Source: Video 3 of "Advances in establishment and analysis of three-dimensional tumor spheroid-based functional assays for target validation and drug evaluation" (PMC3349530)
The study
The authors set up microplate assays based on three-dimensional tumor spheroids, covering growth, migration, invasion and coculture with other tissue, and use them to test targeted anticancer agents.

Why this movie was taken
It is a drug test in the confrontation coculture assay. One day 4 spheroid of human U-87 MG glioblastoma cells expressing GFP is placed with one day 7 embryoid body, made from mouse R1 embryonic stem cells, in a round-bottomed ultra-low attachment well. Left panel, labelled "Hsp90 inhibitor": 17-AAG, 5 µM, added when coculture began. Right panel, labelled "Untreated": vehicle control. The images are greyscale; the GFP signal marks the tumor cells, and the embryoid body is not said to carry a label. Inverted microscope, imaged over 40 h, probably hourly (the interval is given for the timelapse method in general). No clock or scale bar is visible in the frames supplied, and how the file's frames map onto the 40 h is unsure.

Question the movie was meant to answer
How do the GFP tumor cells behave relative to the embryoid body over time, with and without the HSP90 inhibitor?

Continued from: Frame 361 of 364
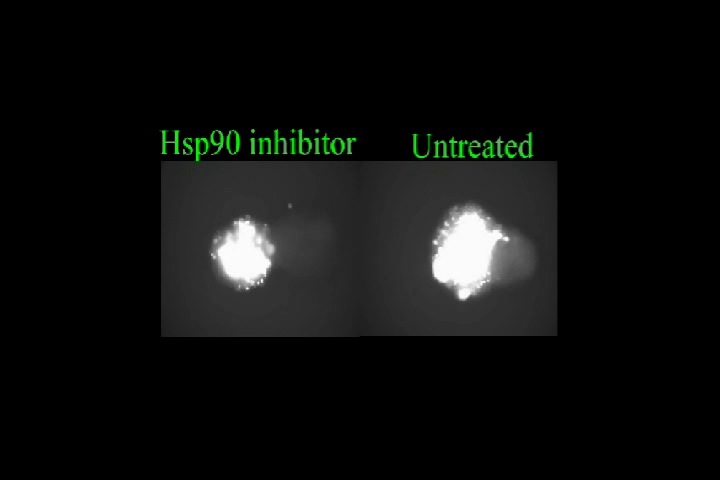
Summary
GFP-expressing glioblastoma cells can stay bound to each other or grip the embryoid body and move onto it, using adhesions, actomyosin and signalling proteins known to depend on HSP90. Frames 1–5 repeat one image, probably a preview of the endpoint; the series runs from frame 6 to 361, and the last three frames carry no picture. It holds about 120 different images, three frames each. If they span the 40 h evenly, which is unsure, nine frames are about an hour and images are about 20 min apart; hourly images would need about five days.

Both tumors met their embryoid bodies by frame 44 (about 4 h), probably by settling. The untreated tumor's facing edge became ragged by frame 93 (about 10 h) and extended an arm by frame 185 (about 20 h). GFP points moved outward along the embryoid body by frame 245 (about 27 h). A leader separated by frame 290 and faded by 335, while another small front formed by 361. The tumor's outline grew nearly threefold or more in area, and less of the embryoid body stayed exposed.

The treated tumor merged its bright masses and rounded up. Its outline grew roughly 1.3- to 1.8-fold depending on the brightness cut-off, then levelled off by about frames 245–290. A separate GFP body moved with its embryoid body, probably passively, then lost its signal from one image to the next at frame 145 (about 16 h).

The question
The movie answers this partly. Untreated GFP cells enlarge the tumor's outline, overlap more of the embryoid body and send an arm along its upper edge; compare frames 48, 200 and 361. Treated cells stay in a compact spheroid touching the embryoid body, with no comparable arm (same frames). This fits 17-AAG reducing motility, spreading or growth while sparing cohesion and contact. In the study's separate bright-field movie of untreated coculture, the two tissues also coalesce, so drawing together alone is normal behaviour.

True invasion is not shown: projection cannot separate surface crawling from entry, and the untreated embryoid body's late glow is probably largely scattered tumor light, because the treated one also glows beside its tumor, more weakly, with no cells seen entering. The wells also began with different shapes and contacts, and the treated well's background was twice as bright and fell by half. Brighter GFP and blooming inflate outlines, and one pair cannot establish a drug effect.

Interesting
1. An untreated leader separates from its followers (frames 200–335). It first advances while the arm and far rim stay nearly fixed, then holds as the whole tumor shifts away. A leader gripping the embryoid body could do this. Confidence is moderate for separation, low for mechanism. Test with confocal or light-sheet imaging of labelled nuclei and actin, with and without myosin II or integrin inhibition.

2. The separate GFP body loses its signal between two images, leaving a remnant that shrinks and persists (frames 144–200). Membrane rupture of one large cell or a small group is likely, but whether the drug caused it is unknown. Test with a membrane-impermeant death dye and caspase reporter across replicate wells.

3. GFP brightens and patches merge in both tumors at first, but the treated tumor's saturated core stops growing around frames 245–290 and then shrinks slightly, while the untreated core about doubles between 245 and 361. Late growth arrest or failing protein synthesis under HSP90 inhibition could do this; in U-87 MG cells 17-AAG cut AKT activity and viability over 48–72 h (PMC3763420). Confidence is low, because exposure may differ and saturation prevents measurement. Test with fixed, unsaturated exposure, a second constitutive reporter, and HSP70 induction and client-protein loss to confirm drug action.

